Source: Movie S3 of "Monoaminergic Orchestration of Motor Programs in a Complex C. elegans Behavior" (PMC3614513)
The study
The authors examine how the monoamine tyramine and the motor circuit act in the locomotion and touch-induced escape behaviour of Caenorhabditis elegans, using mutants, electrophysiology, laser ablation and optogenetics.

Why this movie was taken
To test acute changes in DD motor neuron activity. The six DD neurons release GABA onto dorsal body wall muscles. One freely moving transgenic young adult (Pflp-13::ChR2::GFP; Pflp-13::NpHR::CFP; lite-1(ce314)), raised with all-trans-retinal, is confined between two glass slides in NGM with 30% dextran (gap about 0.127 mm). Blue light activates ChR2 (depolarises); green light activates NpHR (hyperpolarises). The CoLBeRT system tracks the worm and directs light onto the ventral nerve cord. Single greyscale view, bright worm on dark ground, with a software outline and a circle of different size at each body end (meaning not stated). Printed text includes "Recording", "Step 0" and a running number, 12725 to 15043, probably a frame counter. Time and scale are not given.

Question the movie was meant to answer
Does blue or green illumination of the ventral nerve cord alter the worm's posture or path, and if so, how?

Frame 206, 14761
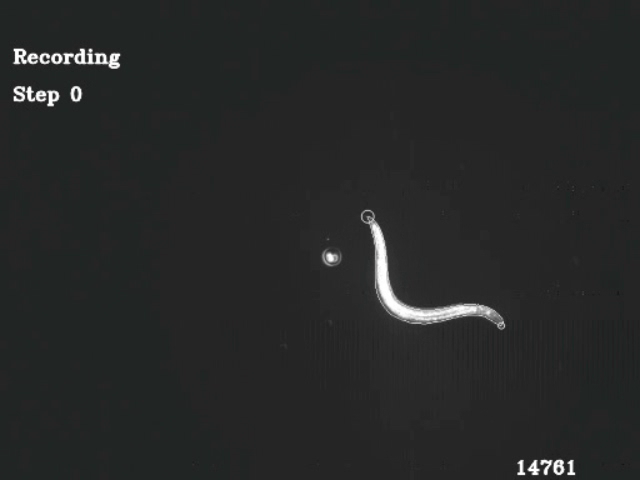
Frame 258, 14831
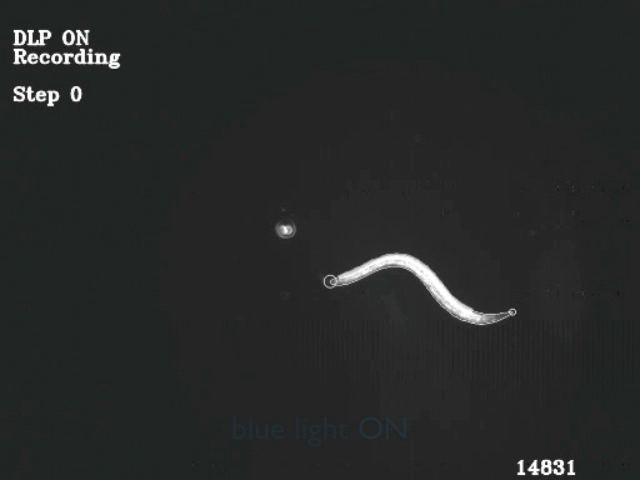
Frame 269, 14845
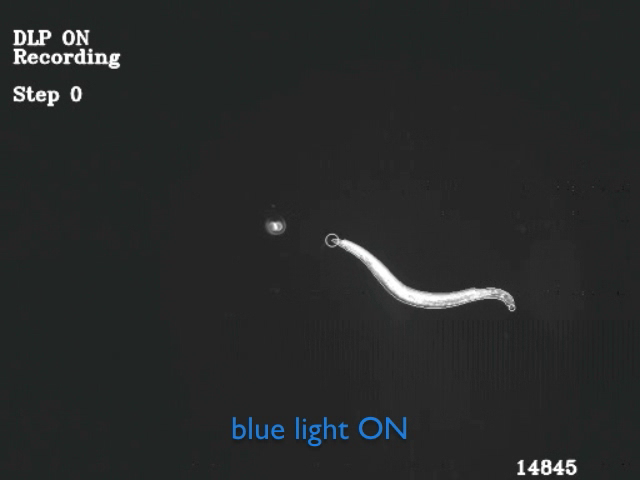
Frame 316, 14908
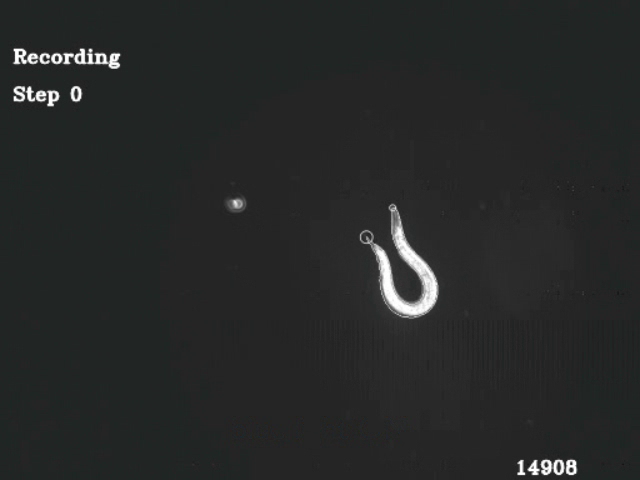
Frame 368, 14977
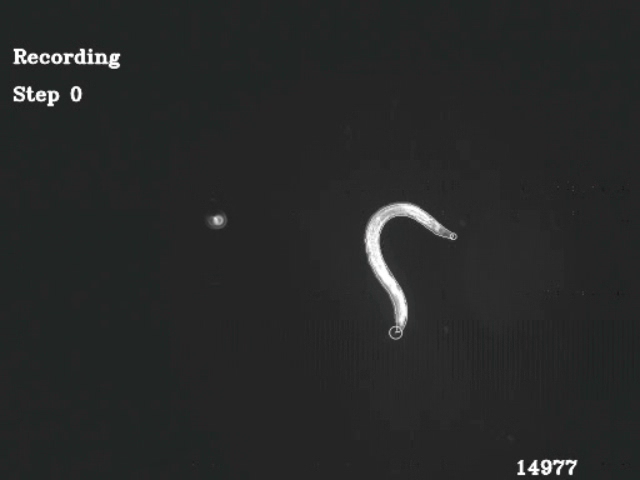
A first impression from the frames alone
Blue light ends in an omega-like ventral fold made during forward swimming, with no reversal first. Seen: from about 14874 the head curls ventrally, the anterior body folds through about 210° by 14897, the head meets the posterior body near 14900, and the axis ends about 85° to the ventral side. No backward movement comes before it. Established: in an escape response, an omega turn normally follows a reversal. Inference: extra GABA on dorsal muscle may be enough at the motor neuron level to produce the turn's shape, without the reversal command state. The direction is opposite to the green trial and the heading change is similar in size, which suggests DD output can push steering either way.

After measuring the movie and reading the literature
Blue light folds forward-moving worm belly-ward, no reversal
In one filmed pulse of blue light on the nerve cells that relax a worm's back muscles, the forward-crawling worm curled toward its belly until its head met its hind end, without backing up first, which the source paper already reports as a light-induced ventral turn during forward movement.

What cannot be tested comes first. The movie has one blue pulse in one worm, no unlit control worm and no recording of the reversal command neurons. The event can be confirmed; its cause and the state of that circuit cannot.

DD neurons relax the dorsal muscle, so driving them should favour bends toward the belly. I traced the midline and removed camera motion with a debris spot. Blue light was on for frames 258-308. The head first made a dorsal half-bend, then turned ventral at frame 289, about 1 s into the light. The bend reached 235 degrees at frame 307, and the head met the posterior body at frames 310-312. None of 12 unlit ventral peaks exceeded 128 degrees, though one of 149 degrees sits at the first frame. Smoothed midbody speed stayed positive and the wave ran head to tail; single unsmoothed frames dip near zero. Heading changed by about 90 degrees ventrally, partly undone later. The one green pulse gave a 194-198 degree dorsal bend. The wild-type touch movie shows a long reversal before its omega turn.

The likeliest cause is the intended one: GABA from DD relaxed dorsal muscle and the next ventral bend of the forward wave was exaggerated. Against it stand the single pulse, the latency and a 172 degree dorsal bend in the dark at frame 372. The causal case rests on the paper's population data and controls, which score any bend above 45 degrees and so support direction more than depth.

The further inference, that the fold bypasses the reversal command state, is untested. No backing was seen; a later paper's finding that D-type activation suppresses AVA would fit.

The paper already reports the turn. It describes a tight ventral bend on blue light, plots it 'during forward movement', shows a nearly closed loop, claims bidirectional steering, and links DD neurons to closed omega turns by ablation. Its definition of an omega turn requires a prior reversal, so 'omega-like' is the right term.

One side point: the two kymographs in Figure 5B seem colour-inverted and exchanged against the movie (r=-0.96 and -0.95 near zero lag). Inversion is firmer than exchange, because periodic bands give other good fits at other lags, and I read the points by eye. It does not change the biology, since stills and movie agree, but the 'Ventral' panel would show the fold starting almost at once, where the movie shows about 1 s.

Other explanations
1) Spontaneous deep turn coinciding with the pulse. For: unlit bends of 149 and 172 deg. Against: the deepest bend falls in the light and in the predicted direction; the paper's controls. About 12%.
2) Off-target activation: flp-13 also drives expression in a few head neurons. Against: light was aimed at the nerve cord, but the illumination pattern is invisible in the movie, so scatter is not excluded. About 10% as a contributor.
3) Light avoidance through LITE-1. Against: lite-1 background, no reversal, opposite turn with green. Below 5%.
4) Tracking, splice or ventral-label artefact. Against: no duplicates, splice only at 193-203, label side consistent between clips. Below 3%.
5) A true omega programme with a reversal missed. Against: no negative smoothed speed in frames 205-308. For: the counter jumps from 12985 to 14752 at the splice, so behaviour more than 53 frames before the pulse is unseen. Below 5%.

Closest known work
Nearest: PMC3614513 (source, opened): same event, same explanation. Left over: only the explicit measurement that no sustained backing preceded the fold, in one pulse.
PMC6173582 (opened, passages): optogenetic depolarisation of cholinergic AS motor neurons gives dorsally biased circling; same principle, different class, no closed fold reported in the passages read.
PMC7544903 (opened, passages): activating GABAergic D-type motor neurons inhibits AVA and favours forward movement; relevant to the missing reversal, but the passages read test electrophysiology and avoidance, not turns.
PMC5030097 (opened, passages): omega and delta turns as a head-curvature pulse on top of the body wave; no DD stimulation in the passages read.
PMC6062986 (opened, passages): tyramine lowers RME head neuron activity to allow deep omega head bends; different neurons, around reversals.
PMC11326294 (not opened, search listing only): neural sequences in directed turning.

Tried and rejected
Reversal after blue light: the first velocity trace showed backing from frame 314, but this was a head/tail swap at the contact frames; corrected, no smoothed backing in either clip. A 240 deg dorsal peak in green fell to 198 deg when end-trimmed and cleaned. A check crashed and gave no measurement. No other movie stimulates DD. Literature searches for DD-driven forward folds returned only the source paper as a direct match. Not run: point-jitter test of the kymograph match, and a test of the unsmoothed speed dips.

